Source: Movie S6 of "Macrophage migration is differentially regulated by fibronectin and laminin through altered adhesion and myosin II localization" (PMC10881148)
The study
The authors plate mouse bone marrow-derived macrophages on glass coated with matrix proteins such as fibronectin or laminin 111, film their random migration, and test the roles of integrins, myosin II and the kinase ROCK.

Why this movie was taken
It tests cilengitide, which blocks RGD-binding integrins, alone or with a second inhibitor. Functionally wild-type macrophages are shown in relief contrast (grey, no fluorescence). Three panels: left, 60 µM cilengitide; middle, 40 µM cilengitide + 20 µM Y-27632 (ROCK inhibitor); right, 40 µM cilengitide + 15 µM blebbistatin (myosin II inhibitor). There is no untreated panel, and the cilengitide dose differs between panels. The coating is uncertain: the caption says 10 µg/ml laminin, but the text and figures citing this movie describe fibronectin. Inhibitors were added at least 1 h before filming and kept throughout. One frame every 10 min for about 16 h; no clock printed. 20x objective; scale bars 100 µm.

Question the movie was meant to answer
How do macrophages look and move when RGD-binding integrins are blocked, and does also inhibiting ROCK or myosin II make a difference?

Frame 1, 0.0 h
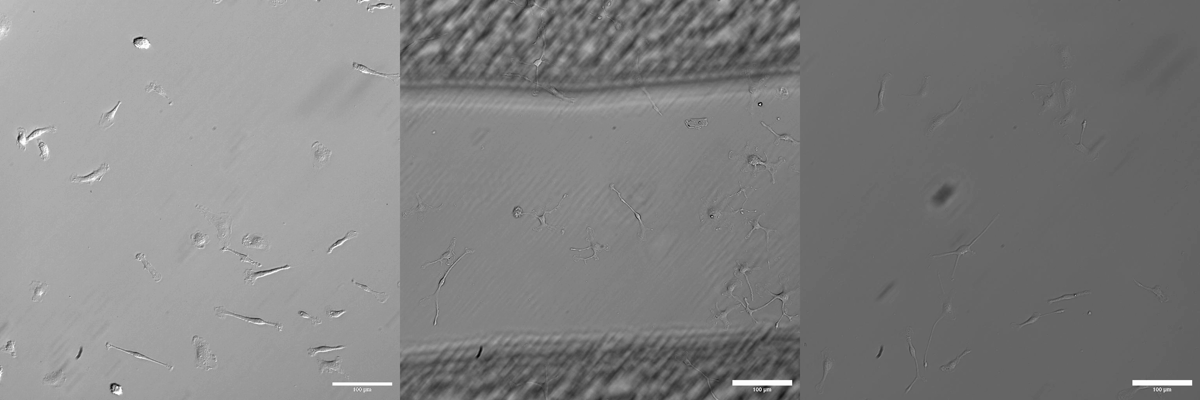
These mouse macrophages crawl by pushing out an actin-driven leading edge, gripping the matrix through integrins, and pulling the rear forward with myosin II, which ROCK helps activate. Cilengitide occupies the RGD-binding pocket of αvβ3 (subnanomolar activity), αvβ5 and α5β1 (nanomolar) (PMC3267166), so tens of micromolar should cover all three. It should leave other anchors available, such as β2 integrins or laminin-binding α6β1. The coating matters here: blocking RGD binding would remove more grip on fibronectin than on laminin. The movie asks whether cells can still attach and move, and what happens when contractility is also lowered.

The inhibitors have already acted for at least an hour, so this is an established state. With cilengitide alone, many cells are still spread as spindles, with some rounder or flat, faint ones among them, so RGD blockade has not abolished adhesion or polarity. With Y-27632 added, many cells have small bodies and several thin, branching processes, as the close-up shows, though a few are long bipolar strands. This fits protrusion continuing while weakened contraction retracts old extensions poorly. With blebbistatin, slender spindles lie beside cells with two or three long thin arms or forked tails and a few flat ones, so lowering myosin II activity directly goes with a similar outgrowth of processes. Movement cannot be judged yet, and without an untreated panel, cilengitide's own effect cannot be isolated.

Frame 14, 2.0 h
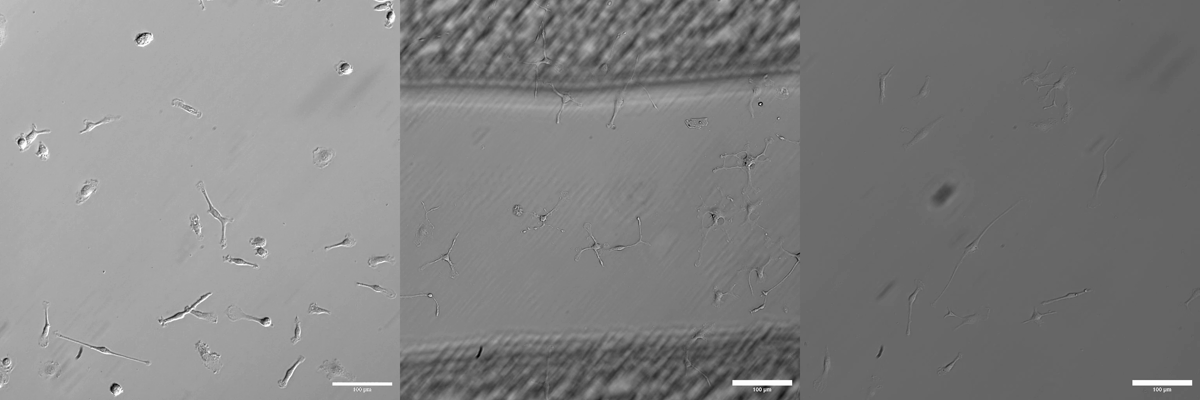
The macrophages stay motile in all three conditions, so anchors that cilengitide does not block, or residual RGD binding, still support enough traction for crawling. With cilengitide alone, spindles shift and change length, and the one near the lower edge draws out from about 120 to 170 µm as its body moves. A nearby macrophage divides: it rounds into a smooth sphere by 0.8 h, is two touching spheres at 1.2 h, and both daughters begin to spread by 2.0 h.

With Y-27632, protrusion and body movement are poorly matched to retraction. In the close-up, a bipolar cell's body advances to one end while its long tail trails behind. Near 1.7 h it forks at the front, and the body then moves into one branch, toward a neighbour. Another macrophage stays put and grows several arms. The trailing tail does creep in and shorten, so retraction is slow and incomplete, not absent.

With blebbistatin, macrophages also remodel their arms. A three-armed cell withdraws its side arm by about 1.2 h and becomes one very long strand, roughly 170 µm by 2.0 h, with its body near the middle. Such a span would be expected if myosin II normally pulls the ends in, yet a whole arm can still be cleared.

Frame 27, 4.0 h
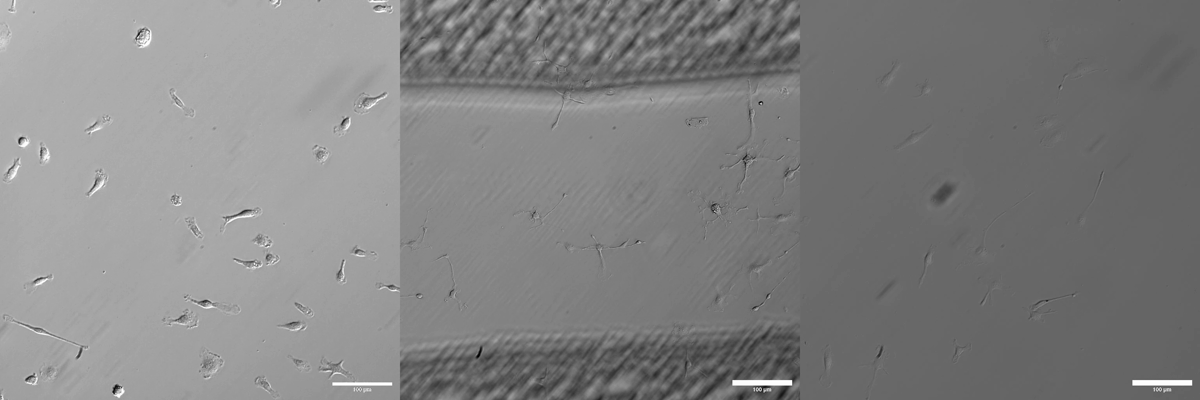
Macrophages under cilengitide alone can still turn a branched shape back into a compact one, implying that contraction and release of old adhesions work without full RGD binding. The three-armed cell near the middle keeps long competing arms until about 3.4 h, then loses most of their length within about 20 min and is a short spindle by 4.0 h. The very long spindle near the lower edge instead travels roughly 110 µm while staying stretched, so tail release varies between cells.

With Y-27632, the bipolar cell in the close-up crosses its star-shaped neighbour. Its body slides about 80 µm along its forward branch, past the neighbour's body and out on the other side by 3.6 h, while the bent tail behind it is pulled straight. The neighbour's body stays put, loses older arms and sends a new branch out sideways from 3.7 h, so the two overlapping cells together look like a T. Above them, another star loses a downward arm and later has another. Bodies can therefore travel and single arms can retract; what seems impaired is coordinated withdrawal that leaves one front.

With blebbistatin, the long strand becomes lopsided: its body slides off axis with a ruffled fan, one process of roughly 100 µm disappears by 4.0 h, and the opposite tail stays stretched. Residual myosin activity or loss of adhesion could explain such retraction.

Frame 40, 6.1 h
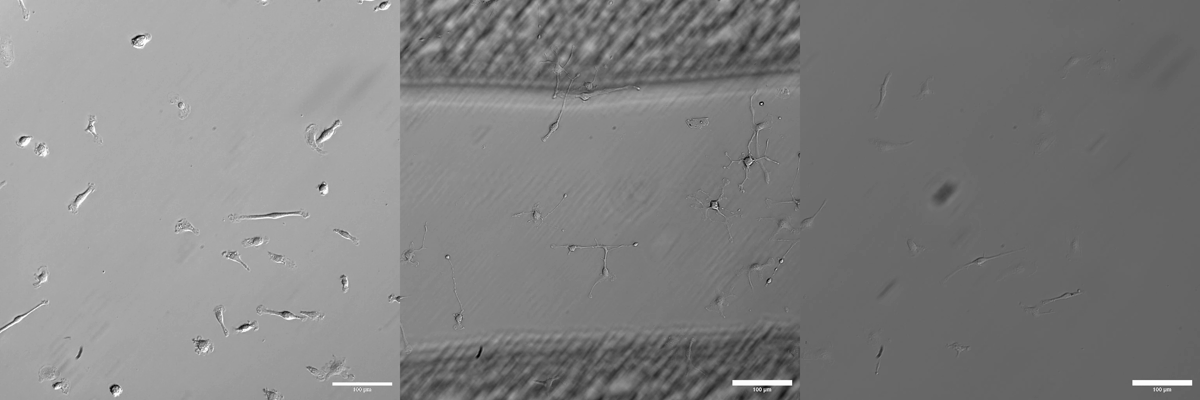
With ROCK inhibited, macrophages can move their bodies by sliding into one branch. In the close-up, the T is two crossed cells: the crossbar is mainly the bipolar cell, whose body has already passed to one side, and the stem belongs to the star-shaped cell. That star first extends its downward branch. Its body leaves the crossing after about 4.8 h and lies roughly 40 µm along the branch by 6.1 h, still tethered to the crossing by a thin tail. Protrusion at the branch tip may pull the body forward. Two other star-shaped neighbours stay put, exchanging arms. A thin beaded strand nearby starts shortening near 5.7 h and pulls in about 40 µm by 6.1 h; this is a tail being withdrawn over tens of minutes, either actively or as tension relaxes after its end let go.

Under cilengitide alone, the central spindle lengthens to about 130 µm with a broadened end on each side, suggesting opposing fronts gripping well enough to hold it stretched.

With blebbistatin, one cell roughly halves its long tail between 4.0 and 4.7 h while growing new processes the other way, and is a strand of about 150 µm by 6.1 h with the old tail gone. Myosin II inhibition at this dose therefore does not prevent retraction of a whole process.

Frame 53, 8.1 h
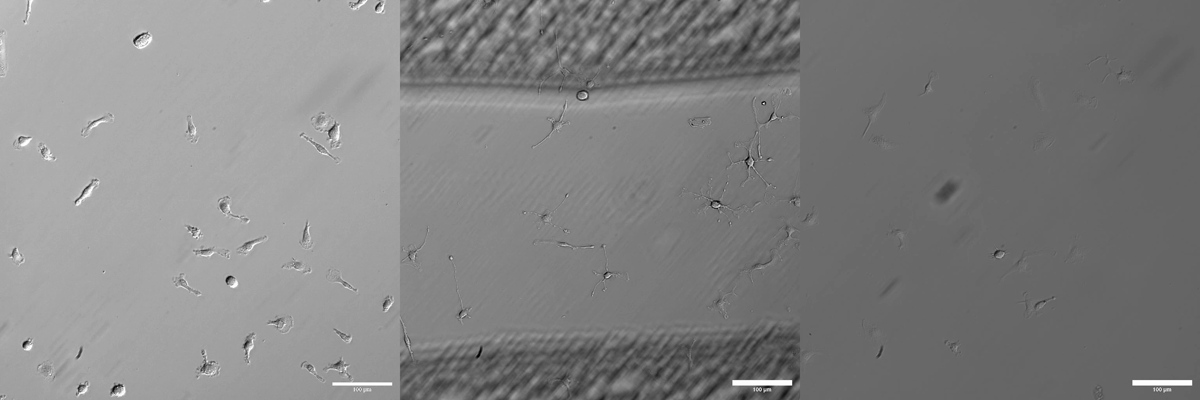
Under cilengitide alone, the long spindle's tug-of-war ends with one front winning, so macrophages can still polarise and release a rear with RGD binding blocked. Stretched until 7.1 h, it has a broad fan on one end while the other thins, after touching a neighbour. By 7.5 h the thin end has pulled in by roughly 75 µm while the fan holds its place and the body slides toward it. Such a fast collapse suggests stored tension released when adhesion failed, probably helped by myosin II; contact with the neighbour may have contributed. The cell then crawls on, trailing a short tail. Nearby, a spindle rounds into a smooth sphere between 7.8 and 7.9 h, perhaps entering mitosis.

With Y-27632, the two crossed cells come apart. The bipolar cell draws its trailing end in by roughly 50 µm between 6.4 and 7.3 h and lies clear by 7.9 h as a separate strand. The star it crossed keeps a thin tail anchored near the old crossing and sprouts new short arms, while the two other stars remain in place.

With blebbistatin, the 150 µm strand shortens to about 55 µm by 6.8 h and is round from 7.5 to 8.1 h, still bearing short spikes. These suggest a cell pulled in around remaining attachments more than a smooth mitotic sphere. Another cell moves away from two of its processes, which stay stuck behind it, as expected if rear adhesions are not pulled free.

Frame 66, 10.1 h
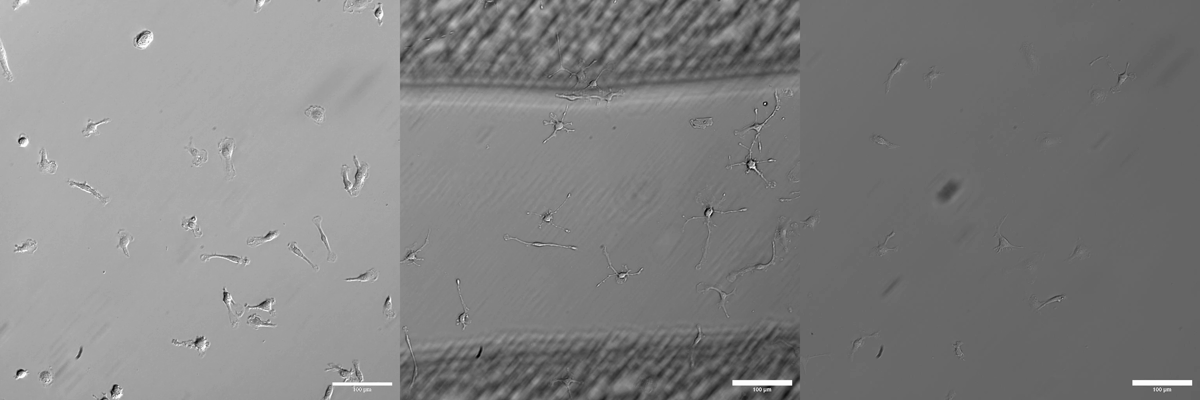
Macrophages complete division with RGD integrins blocked, and their daughters regain traction. Under cilengitide alone, a single round cell is two touching spheres by 8.4 h. One spreads by 9.0 h and the other by 9.8 h, so the recent rounding was mitosis, not detachment. Rounding need not mean division, though: another cell looks round at 9.5–9.8 h and has respread by 10.1 h. A spindle nearby stretches to roughly 120 µm by 9.0 h, then is compact near its upper end by 9.3 h, another rapid rear release.

With Y-27632, a cell at the edge of the clear zone rounds by 8.1 h, is two bodies by 8.4 h, and both are spreading apart by 9.0 h, so partial ROCK inhibition allows cleavage. The daughters still seem joined by a thin beaded strand at 9.9 h, possibly a persistent bridge or two touching tails. Star-shaped cells keep reshaping their arms around nearly fixed bodies.

With blebbistatin, the cell round since 7.5 h keeps its short spikes, begins to re-extend at about 9.3 h and is one triangular body with a long arm by 10.1 h. No furrow or second body appears in the roughly two hours it is round, so simple retraction and re-adhesion is the likelier reading; failed cytokinesis cannot be excluded because nuclei are unresolved.

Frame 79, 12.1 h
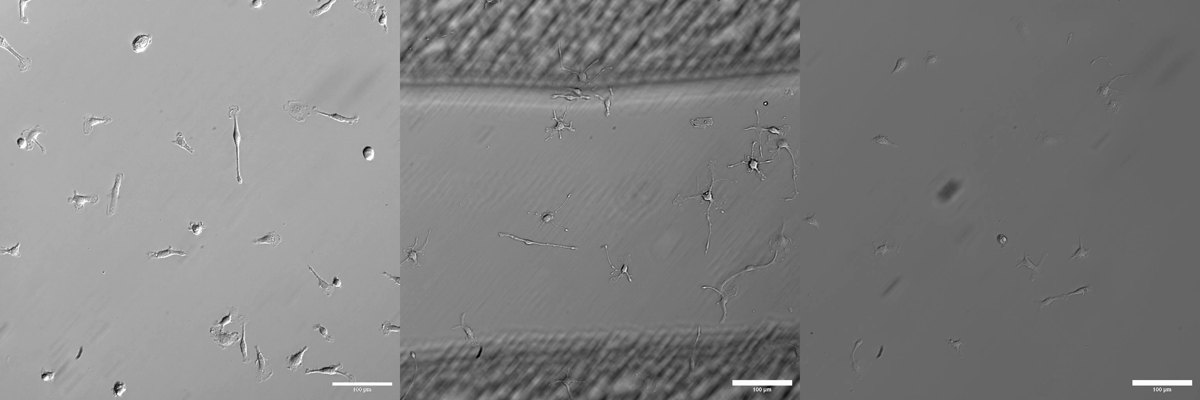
Macrophages under cilengitide alone can stretch and recoil repeatedly, so tension keeps building and releasing with RGD binding blocked. One spindle reaches about 90 µm at 10.4 h, collapses to a compact body by 10.7 h, stretches again by 11.5 h and is nearly round at 12.1 h. Both collapses end near the same leading end, suggesting that the opposite adhesions fail first, probably under myosin II pull, for little net advance. A neighbour collapses and re-extends similarly. A third cell instead stays stretched at roughly 125–150 µm from 11.2 h, so grip can persist. Another turns smooth and round by 11.5 h and remains so, perhaps in mitosis.

With Y-27632, no comparable whole-cell cycling is evident. A star-shaped body advances about 45 µm behind a new fan by 10.7 h, then slips back nearly 20 µm, while its long arm and side branches stay behind; the bipolar cell remains extended.

With blebbistatin, the triangular cell collapses between 11.0 and 11.2 h into one small dense round body, leaving a piece of its long arm behind, and it is still round at 12.1 h. Adhesion loss or early cell death could explain this; no second body forms. The branched cell beside it is its flat neighbour, already there before, which now pulls itself into arms.

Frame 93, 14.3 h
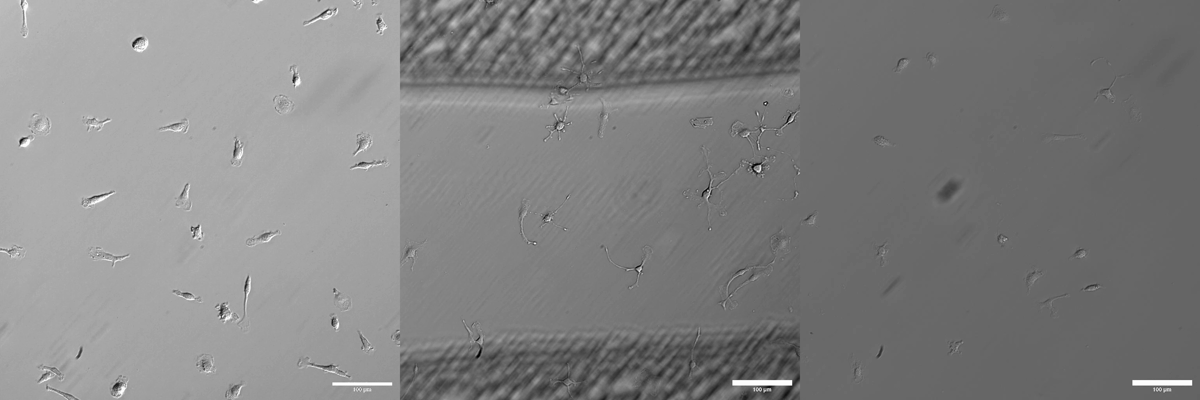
Macrophages keep dividing, respreading and switching direction under cilengitide alone. The smooth round cell becomes two touching spheres by 12.4 h, confirming mitosis. Its daughters begin spreading by 12.9 h and one is a spindle by 13.5 h, so new adhesions form quickly despite RGD blockade. The cell that had held its stretch pulls in toward its upper end by 12.9 h, re-extends, then gathers near its lower end by 14.0 h. Repeated rear failure at one end is therefore not general: either front can lose grip. Lower down, a spindle's body moves about 65 µm toward its upper fan between 13.5 and 14.0 h. The end it leaves first snaps in by roughly 40 µm, then grows back out and spreads, so the lost front is rebuilt within half an hour.

With Y-27632, the long bipolar cell turns: it sprouts a third arm from its middle by 13.5 h, moves its body into it and withdraws one old arm by 14.0 h, re-forming as a hook. Delayed detachment or residual contraction could explain the withdrawal. Nearby, a star-shaped cell grows a new long arm.

With blebbistatin, two cells that had lain end to end, joined by a thin thread, come apart by about 13.4 h. One remains a short spindle, the other a small branched cell, and the dense round cell nearby does not respread.

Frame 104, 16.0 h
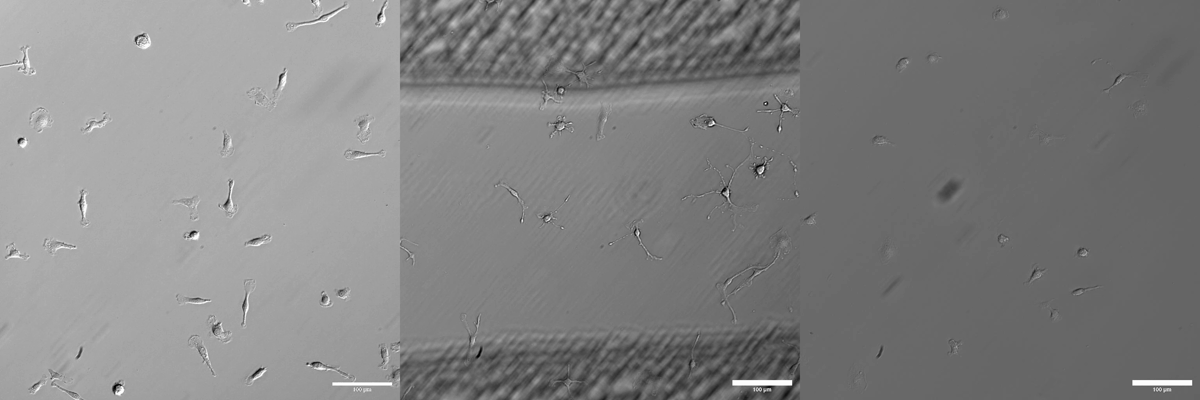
Macrophages under cilengitide alone still build and release tension at 16 h, but much of that work goes into reversals. The central spindle moves toward its upper fan by 14.9 h, trailing a retraction fibre, stretches and heads back down by 15.7 h, then has an upper fan again at 16.0 h, so neither front stays dominant. Above it, a cell stretched to roughly 125 µm withdraws its rear after 15.4 h behind a broad fan. Two already separate cells become touching spheres at 14.9 h, respread, then round again, so paired spheres alone do not prove division.

With Y-27632, a star-shaped cell slides about 60 µm into one branch, leaving a curved tail and the thin remnant of an older arm; the hooked cell forks, then advances as a spindle. Partial ROCK inhibition thus permits slow polarisation, while other stars stay fixed, one of them now a dense round body with only short spikes.

With blebbistatin, most macrophages are now small, compact or round and barely leave their places; one more pulls in its arms and is round by 15.2 h. A single short spindle still extends and shortens. Low motility fits lost contractile traction, but failing adhesion or declining health would look similar.

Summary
Macrophages crawl by extending actin-rich fronts, gripping matrix through integrins and withdrawing the rear with ROCK-tuned myosin II. Cells here stay attached for 16 h with RGD-binding integrins blocked, so other receptors, or residual RGD binding, probably carry traction. Under cilengitide alone, most are spindles or compact polarised cells. Opposing fronts stretch them until one end lets go, as at 7.1–7.5 h and 10.4–10.7 h, often followed by reversal. Cells divide and daughters respread at 0.8–2.0, 8.1–9.8 and 12.1–13.5 h. With Y-27632, cells already carry branching processes at 0 h. Many star-shaped bodies stay put while exchanging arms; others slide into one branch (5.0–6.1 h), and a bipolar cell crosses a star-shaped neighbour (2.0–3.6 h) and separates from it by 7.9 h. One cell divides at 8.1–9.0 h. With blebbistatin, slender, forked and three-armed cells at 0–6 h stretch to 150–170 µm, yet whole arms can still be withdrawn; later, cells round up or become small and compact, and move little.

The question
The movie answers partly. Macrophages with RGD-binding integrins blocked remain adherent, polarise and migrate, mainly as spindles or compact cells (0–16 h). Adding either ROCK or myosin II inhibition goes with long thin processes, branching and poor coordination between body movement and arm withdrawal; this fits contractility normally clearing competing extensions. Motility also diverges with time. The overlap of cell shapes with those 1 h later stays near 0.4 under cilengitide alone, but rises from about 0.46 to 0.62 with Y-27632 and from 0.51 to 0.67 with blebbistatin, so those cells shift and reshape less. This movie has no untreated or single-inhibitor panel, and cilengitide doses differ. The study's separate movies show long bipolar spindles in untreated cells on fibronectin, many-armed cells with Y-27632 plus blebbistatin and no cilengitide, and slowing in untreated cells on fibronectin and in cells with blebbistatin alone on laminin. These shapes and the slowing therefore need not depend on cilengitide, and synergy cannot be shown. The uncertain coating leaves open which integrins were needed.

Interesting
First, spindles under cilengitide alone cycle between stretch and collapse (10.4–12.1 h), and either end can fail and be rebuilt within half an hour (13.5–14.0 h). Weak grip may make two fronts compete without a lasting winner. I am confident of the cycles, not the cause. Traction force microscopy with labelled adhesions, with and without cilengitide, would test it.

Second, ROCK-inhibited bodies slide into one existing branch (5.0–6.1 h; again before 16.0 h), while other stars stay fixed. Branch-tip pulling may move the body and nucleus without clearing the other arms. The movement is clear, the mechanism a guess. Laser-cutting the leading or trailing branch, with nuclei and microtubules labelled, would separate pull from push.

Third, blebbistatin-treated cells shift from mostly slender or long-armed at 0 h to mostly compact or round by 16 h; one collapses at 11.0–11.2 h and never respreads. The same drift occurs with blebbistatin but no cilengitide on laminin, so failing RGD grip is not required. Toxicity is plausible, since blebbistatin is cytotoxic and aggregates above about 10 µM (PMC4886532); weakening adhesion or inhibitor loss remain possible. A soluble, stable derivative, washout and viability staining would distinguish these.

